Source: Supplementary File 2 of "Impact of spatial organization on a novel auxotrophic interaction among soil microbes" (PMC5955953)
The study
The authors grow the plant-root endophytic fungus S. indica on a fully defined medium, alone or with the soil bacterium B. subtilis, and test how vitamins, including thiamine (vitamin B1), and neighbouring microbes affect its growth.

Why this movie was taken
Supplementary Files 1 and 2 are a pair of time-lapse recordings of S. indica used to look at the effect of thiamine. File 1 is described as growth without added thiamine; this one is therefore most likely S. indica alone with thiamine added, but the caption does not say so. A spore suspension was inoculated on agar in a six-well plate at 30°C and filmed with a ×4 objective. The images are greyscale, with no fluorescent marker mentioned. There are two fields side by side; the methods say fields were chosen at the interior and periphery of each colony, so these are probably interior (left) and periphery (right), but they are not labelled. The printed clock runs from 00:00 to 74:00 (hours:minutes); 445 frames suggest about 10 min per frame, although the methods state 1 h intervals. Scale bar 0.5 mm.

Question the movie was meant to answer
How does S. indica growth change over time in each field under this condition, if at all?

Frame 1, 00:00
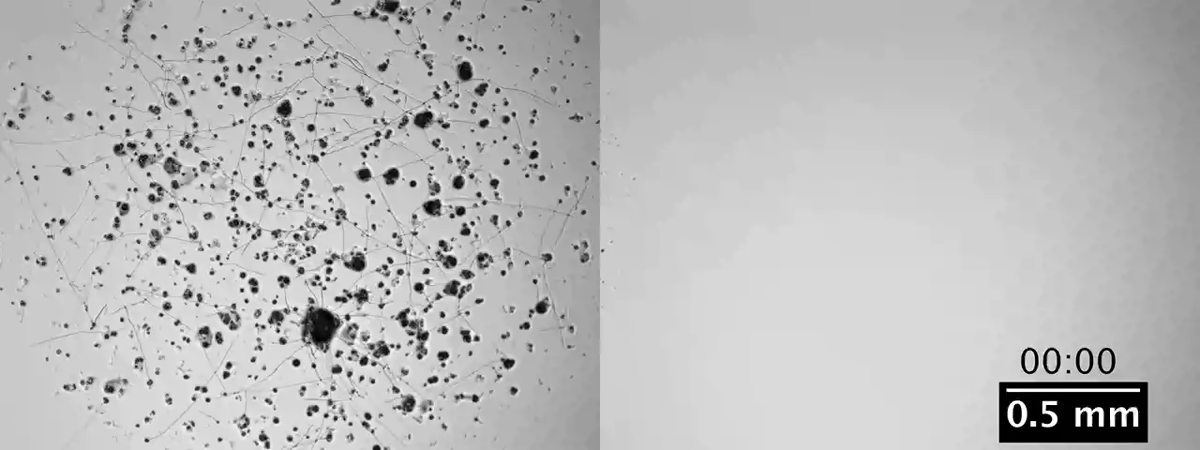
*Serendipita indica* is a root-endophytic basidiomycete that spreads by hyphae and survives as thick-walled chlamydospores. A germinating spore spends its reserves on a germ tube, which extends only at its tip as vesicles deliver new membrane and wall material. Branching multiplies the tips, and the colony then advances onto fresh medium. This growth needs thiamine: its active form, thiamine pyrophosphate, is the cofactor of pyruvate dehydrogenase, α-ketoglutarate dehydrogenase and transketolase, so central carbon metabolism stalls without it. Other work reports that *S. indica* cannot make thiamine and must take it from its surroundings [PMC11440039], so growth on defined medium should stop once spore stores run out. This movie probably tests the supplied case, followed inside the inoculum and at its edge.

At 00:00 the inoculated field holds many scattered spores, single or in small groups, plus dense clumps, the largest about 0.13 mm across. Thin, sparse hyphae already run hundreds of micrometres between them. Either some spores germinated before the clock began, or hyphal fragments came with the suspension; one frame cannot separate these. No continuous mycelium has formed. The other field, probably the periphery, is bare agar with at most a few specks at one margin, so any hyphae appearing there later will most likely have grown in from the inoculum.

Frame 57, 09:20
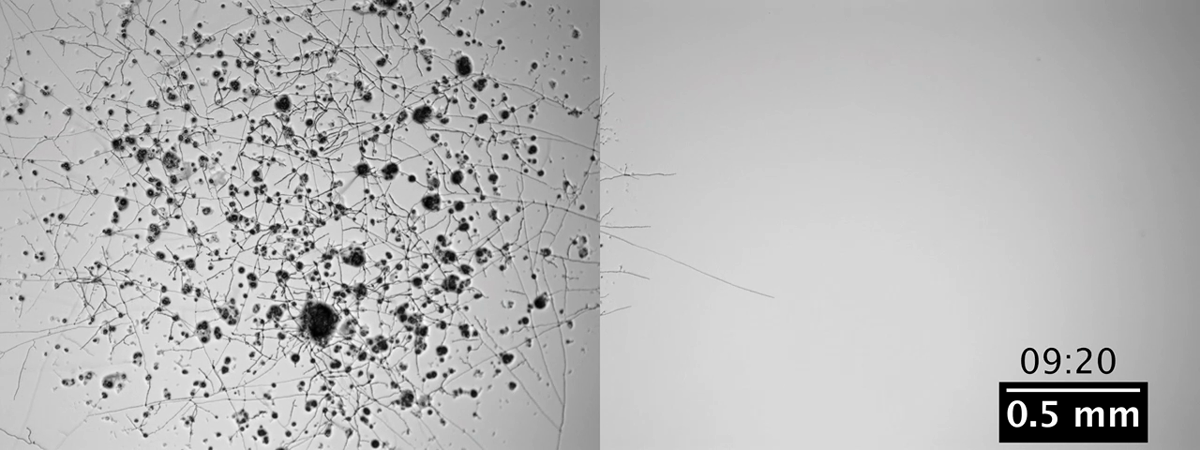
The fungus is shifting from sparse exploration to branching, while a few leading hyphae begin to colonise bare agar. In the inoculum, growth is under way almost from the start: short side branches and new outgrowths are visible by about 01:10, then lengthen and multiply steadily into an open mesh by 09:20, adding about 5 mm of visible hypha per hour across the field. There is no obvious lag, so the spores and hyphae were probably already active when filming began. Many new hyphae look thicker and darker than the older ones, probably because they are richer in cytoplasm, though focus could contribute. The spores and clumps stay in place, so the added material is hyphal.

At the probable periphery, hyphae enter from about 02:00 and only from the margin that held specks, supporting the inference that they come from the inoculum. The leading hypha adds roughly 0.5 mm between 03:10 and 09:20, about 85–90 µm per hour. Such sustained extension implies that vesicles and cytoplasm keep reaching its tip from the hypha behind. Spore reserves could still be paying for this: the paired recording, described as lacking added thiamine, builds its mesh almost as fast over the same hours.

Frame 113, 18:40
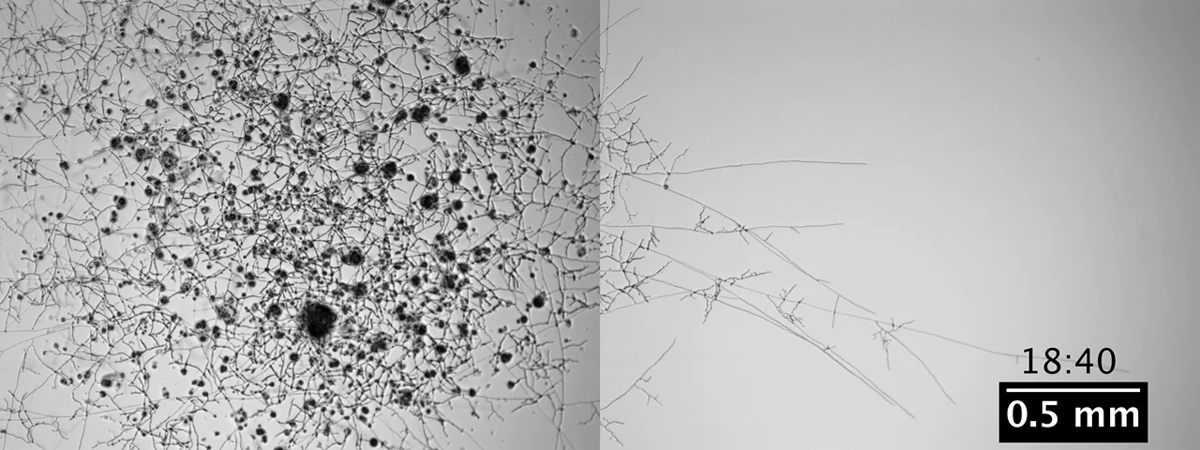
The colony now divides its growth between a few long runners that explore and dense side branching that fills the ground behind them. At the probable periphery, the leading hypha accelerates, from about 130 µm per hour until 12:30 to about 140 until 15:30 and about 170 by 18:40, when its tip is near the far side of the field. A side branch emerges on it at about 11:20, near where its tip stood at 09:20 and roughly 0.25–0.3 mm behind the advancing apex. More branches follow, and by 18:40 many have become short, repeatedly forked tufts, while other long hyphae run nearly parallel. The leader does not slow as it branches, so vesicle supply probably exceeds what one tip can use, and the surplus supports new apices.

In the inoculum, short branches keep filling gaps in the mesh while clumps stay in place. This continuing gain across both fields suggests the fungus is assimilating nutrients from the medium. In the paired recording, described as lacking added thiamine, the mesh now gains only about two thirds as much hyphal length, so the two colonies begin to diverge as spore stores would be running down; one colony of each cannot prove the cause.

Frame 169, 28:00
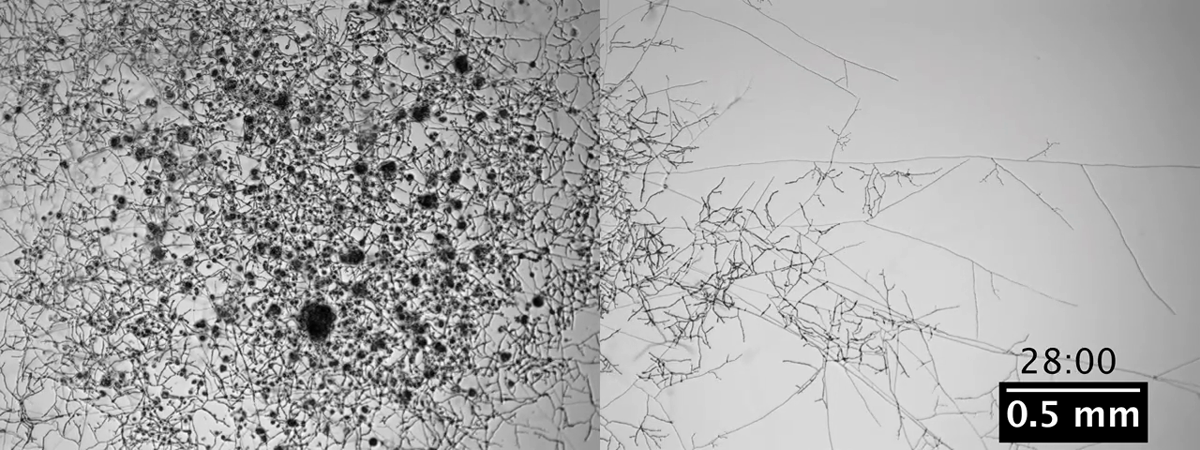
The colony keeps exploring and filling at once, and some side branches now become runners themselves. At the probable periphery, the upper runner extends at about 140 µm per hour at first and about 160–170 by 26:30, then leaves the field. A branch that emerges shortly before 24:50, within about 0.1 mm of its tip, grows at about 180–190 µm per hour, slightly faster than its parent, and is about 0.65 mm long by 28:00. Branches farther back mostly fork into short tufts, which merge into dense patches nearer the inoculum. Apices probably compete for vesicles and cytoplasm: a neighbouring runner manages only about 60 µm per hour until 21:00, forks, and then one arm recovers to 120–130, so slowing is local and reversible rather than colony-wide.

In the inoculum, branches close many gaps, though some clear patches persist. Blurred hyphae in one area suggest growth above or below the focal plane. Small dark rounded bodies also become more numerous; they could be new chlamydospores, swollen cells or hyphae seen end-on. Growth shows no sign of stalling. In the paired recording, described as lacking added thiamine, the inoculum mesh is by now almost static, which is consistent with thiamine sustaining growth here but rests on one colony of each.

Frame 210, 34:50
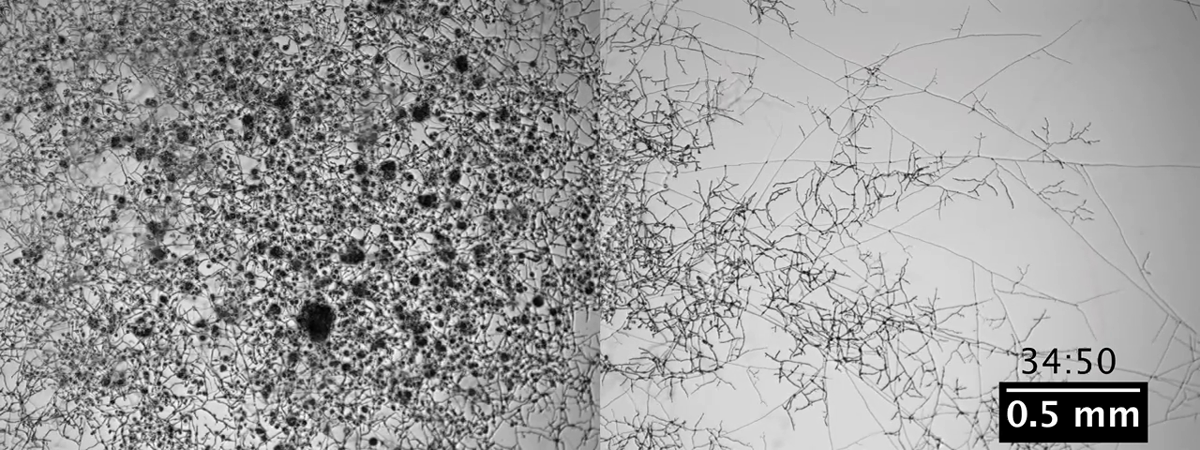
The colony's older regions now appear to be turning from extension towards forming swollen cells, while its front still explores and branches. In the inoculum, many more small dark rounded bodies appear among the hyphae. Similar bodies begin to appear on or near short branches in the densest, oldest part of the probable periphery, some of them well inside ground that was bare agar at the start. That favours new swellings over displaced inoculum. At roughly 10–20 µm, they fit *S. indica* chlamydospores, which form on bead-like hyphae after a few days of growth [PMC7076966], though beaded hyphae or overlapping branches remain possible. Local crowding or nutrient depletion may redirect resources into storage and thick walls.

At the front, a runner higher in the field advances at about 150–180 µm per hour until 30:00. A lateral then emerges only about 60 µm behind its apex, and the apex stops for about an hour while the lateral accelerates to 120–145 µm per hour; from 31:10 the apex resumes at about 110–140. A new branch so close to the tip has probably drawn off its vesicle supply. By about 34:00 the runner reaches and crosses an older horizontal runner; whether they fuse cannot be resolved. Forked tufts thicken along runners that were nearly bare at 28:00, so the hyphae behind the tips still supply many apices. The colony-wide gain continues, with no sign of exhausted thiamine.

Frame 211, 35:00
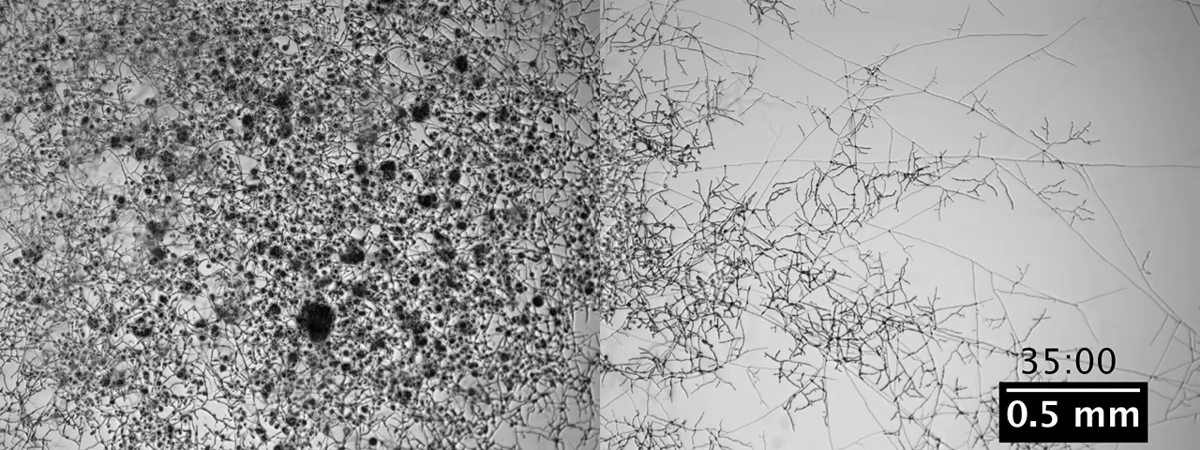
Only a few apices visibly extend in these ten minutes, and they are thin branches at the front of the probable periphery. The forward branch of a forked hypha, a lateral near the crossing runners and another beside the horizontal runner each gain roughly 10 µm, or about 60–80 µm per hour. That is about half the pace of the earlier runner, though over so short a step the rates are rough. Each advance continues along the existing line, as expected when vesicles feed wall growth at the tip.

The forked tufts behind show no clear gain. They may be growing more slowly because many apices share one parent hypha's supply, but ten minutes is too short to say they have stopped. In the inoculum, the mesh, clumps and rounded bodies look unchanged, so this step neither supports nor weakens the idea that chlamydospores are forming there.

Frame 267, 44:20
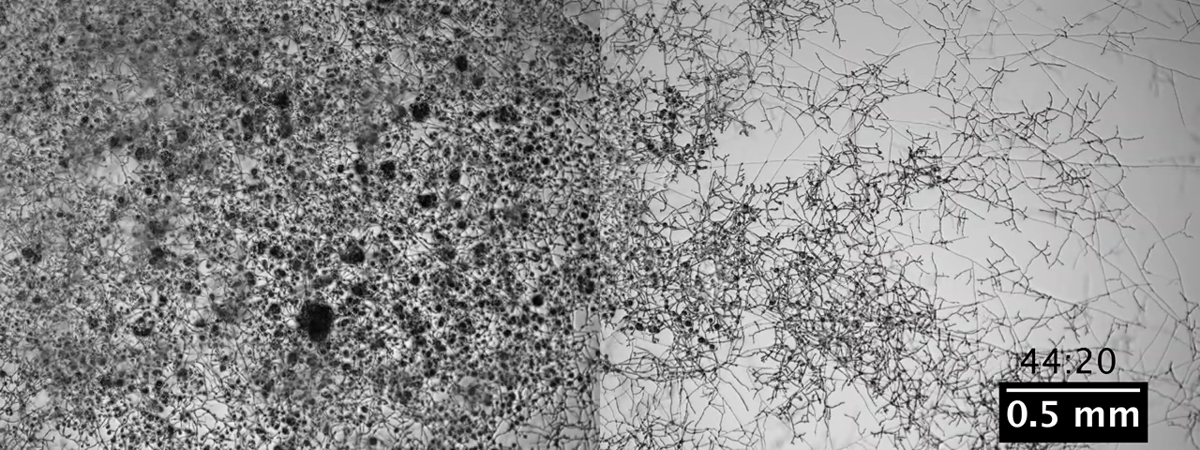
The colony thickens strongly behind its front while chlamydospore-like swelling spreads outward through its older parts, and a few runners still explore. At the probable periphery, forked tufts keep branching until neighbouring patches merge into a mesh, so their lack of visible gain around 35:00 was slow growth, not arrest; the visible hyphal length in this field grows by about 70% over the interval. An outer tuft advances only about 0.1 mm in nine hours, whereas a runner over the most open agar covers about 120–140 µm every hour until it leaves the field. The tuft's many apices probably share one parent hypha's supply.

In the oldest patches, faint swellings become distinct dark, round bodies by about 38:10–41:10, and by 44:20 many branch tips farther out end in small knobs. These bodies enlarge in place on branches, which strengthens the case for chlamydospores over overlapping hyphae. They are most numerous beside the inoculum and thin out toward the front, so swelling follows distance from the inoculum, where the branches are both older and denser. Age, crowding or nutrient depletion could each be the trigger.

In the inoculum, hyphae close more gaps but parts blur, probably because growth is leaving the focal plane. Continued branching at the front argues against colony-wide starvation, including for thiamine.

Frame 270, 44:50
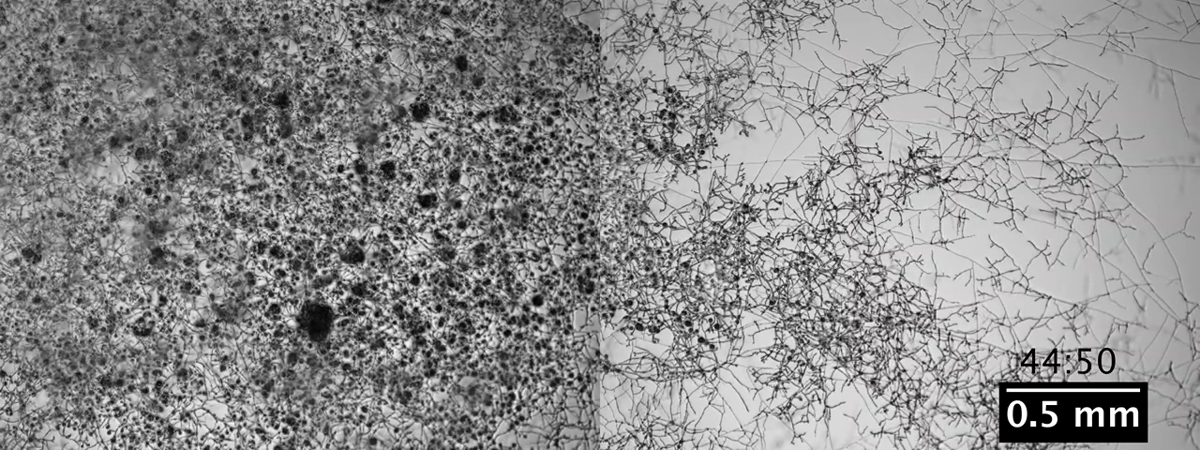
The fungus still extends in two modes over this half hour: one thin branch explores the outermost agar while the rest of the front creeps. At the far edge of the probable periphery, the thin branch gains about 45–50 µm, or roughly 95 µm per hour, and by 44:50 a side branch begins to bud less than 0.1 mm behind its tip. This pace is below that of the fastest earlier runners but close to that of the first hypha to enter the field, so exploration has not ended at the colony's edge.

On the sparse hyphae just beyond the dense patch, fine laterals lengthen by under 10 µm; followed from 43:20, they advance at only about 15 µm per hour, which fits tip growth shared among many apices. Inside the patch, forked branches keep their layout, and the dark knobs neither enlarge clearly nor gain obvious new neighbours. Earlier swellings took hours to become distinct, so this stillness fits slow chlamydospore formation and does not show that it has stopped. The inoculum is also visibly unchanged. The interval adds no new evidence about nutrient depletion or thiamine.

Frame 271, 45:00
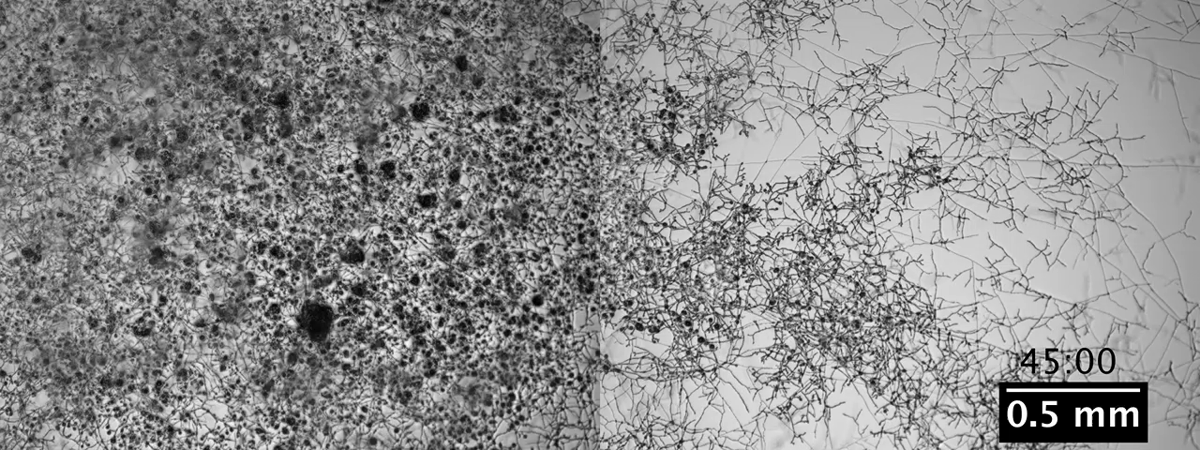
The fungus barely changes over these ten minutes, apart from the thin branch at the outermost edge of the probable periphery. Its tip gains roughly 15–20 µm along its existing line, consistent with the pace noted at 44:50, and the side branch just behind it lengthens from a bud into a short spur. The tip keeps moving while the spur forms, so this hypha can supply both apices.

The fine laterals beside the dense patch do not gain a measurable length, as expected at about 15 µm per hour. The forked tufts and mesh keep their layout, and the dark knobs neither enlarge nor multiply visibly. The inoculum also looks the same. Because the swellings have taken hours to become distinct, this stillness cannot show whether chlamydospore formation has paused, and it adds nothing about nutrient or thiamine supply.

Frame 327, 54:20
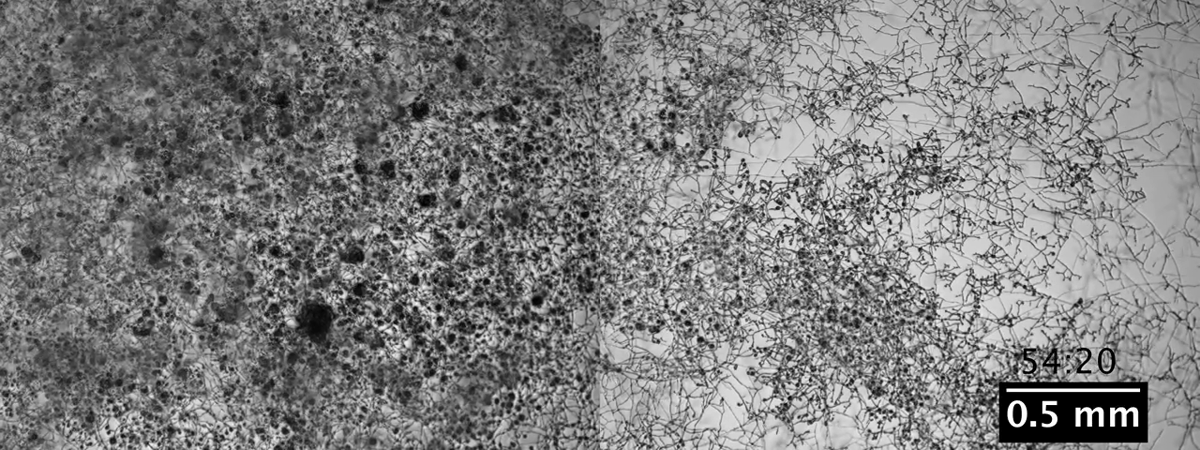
The outer, sparse branches now switch from extending to swelling at their tips, so chlamydospore-like differentiation has reached most of the visible probable periphery except its outermost edge. Until about 48:10, many fine laterals there still lengthen and fork; beside the open gap, a fork that had been advancing stops by about 52:00. From about 49:40 branch ends thicken into small knobs, and by 54:20 many carry distinct round bodies, mostly about 10–15 µm across. A nearly bare hypha beside the dense patch also gains short laterals, several soon capped by such bodies. Tip-directed wall growth has probably given way to swelling in all directions and storage, though wall thickening cannot be resolved.

The bodies become numerous at successively greater distances from the inoculum, while thin, partly blurred hyphae at the far edge still carry few. Because many swelling branches border open agar, crowding alone is unlikely to be the trigger; branch age, or nutrients depleted by diffusion through the agar, fits better. Gaps between branches persist, so filling is slowing here. In the inoculum, blurring spreads, probably from growth outside the focal plane, while clumps stay put. Thiamine shortage is a less likely trigger, because in the paired recording, described as lacking added thiamine, growth has stopped by now without comparable swellings at the periphery.

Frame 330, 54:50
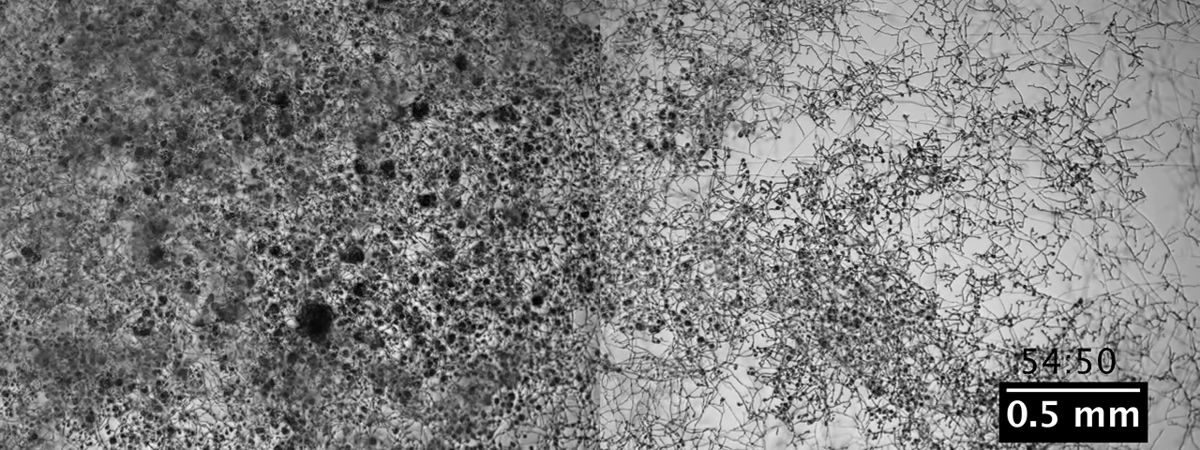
The fungus holds its form over this half hour, and the sparse outer branches beside the gap have almost stopped extending. No fine lateral there gains a measurable length. Half an hour alone could not separate this from the 15 µm per hour seen around 45:00, but the fork beside the gap has held its tips almost fixed since about 52:00, which supports the switch away from extension described at 54:20. An early runner would have added about 65 µm in the same time, enough to see easily.

The knobs and dark, round bodies on these branches stay in place without clearly enlarging or multiplying. Chlamydospores could still be storing reserves or thickening their walls, changes too slow or too fine to resolve here. The inoculum also looks unchanged, although its dense, partly blurred mesh could hide small gains. Slow extension alone cannot distinguish normal maturation from depletion of a nutrient.

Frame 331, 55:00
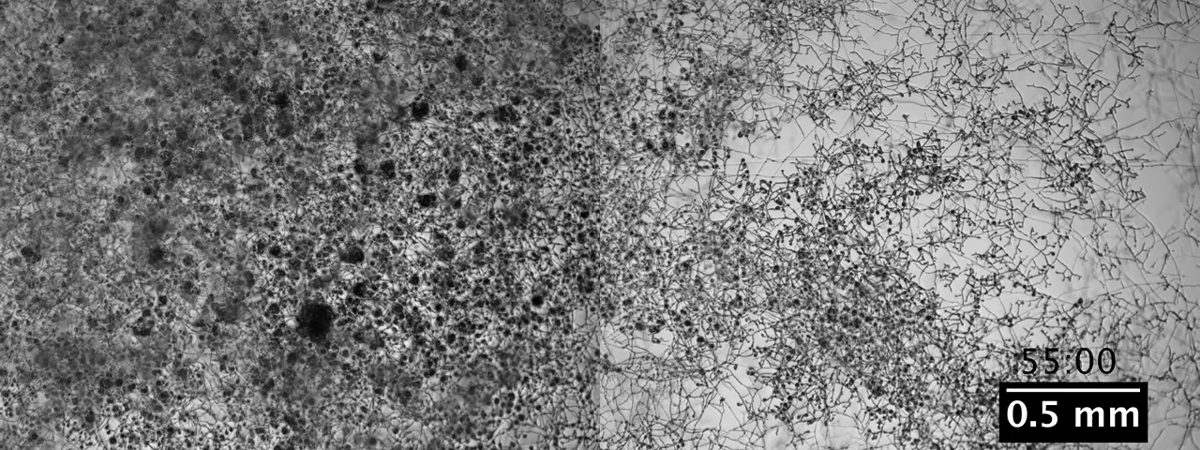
The fungus does not visibly change over these ten minutes. Around the gap beside the dense patch at the probable periphery, the fine laterals end where they did at 54:50, no new branch appears, and the dark, round bodies on their tips neither enlarge nor multiply clearly. An early runner would have added over 20 µm in this time, enough to see, so no visible tip here is extending at that pace. Slower growth of a few micrometres would go unnoticed.

This fits the turn from extension to swelling described at 54:20, but the swellings themselves took hours to become distinct, so their stillness does not show that chlamydospore formation has finished. The inoculum's dense mesh and clumps also look the same. The interval says nothing new about thiamine or other nutrients.

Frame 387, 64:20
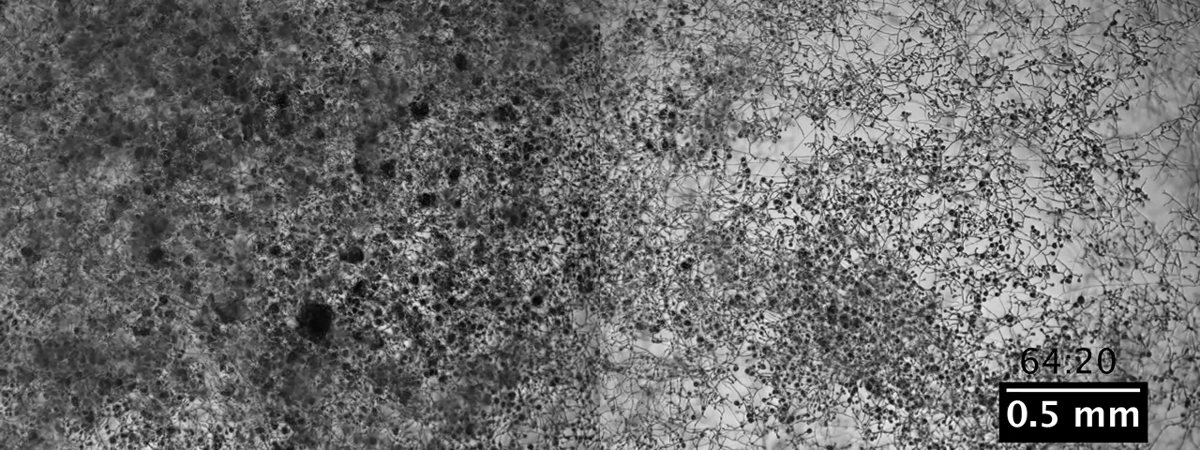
The outer branches now put their growth into maturing chlamydospore-like cells rather than length. Around the gap beside the dense patch at the probable periphery, tip knobs round up and darken in place from about 56:30, and many are distinct bodies by 61:10. By 64:20 they are typically about 15 µm across, the largest about 20, often several on one forked branch, and roughly five times as many are dark and distinct as at 55:00. The hyphae carrying them barely change course or length. The stillness at 55:00 was therefore slow swelling, not completed differentiation. Cytoplasm and reserves probably move from the hyphae into these terminal cells. Darkening would fit dense contents or thicker walls, but neither is resolved.

At the outermost edge, thin, partly blurred hyphae still become denser, and dark bodies there increase severalfold but remain fewer than nearer the inoculum. This supports an outward wave that follows branch age, though local depletion could contribute. In the inoculum, the mesh darkens and blurs further, hiding individual cells.

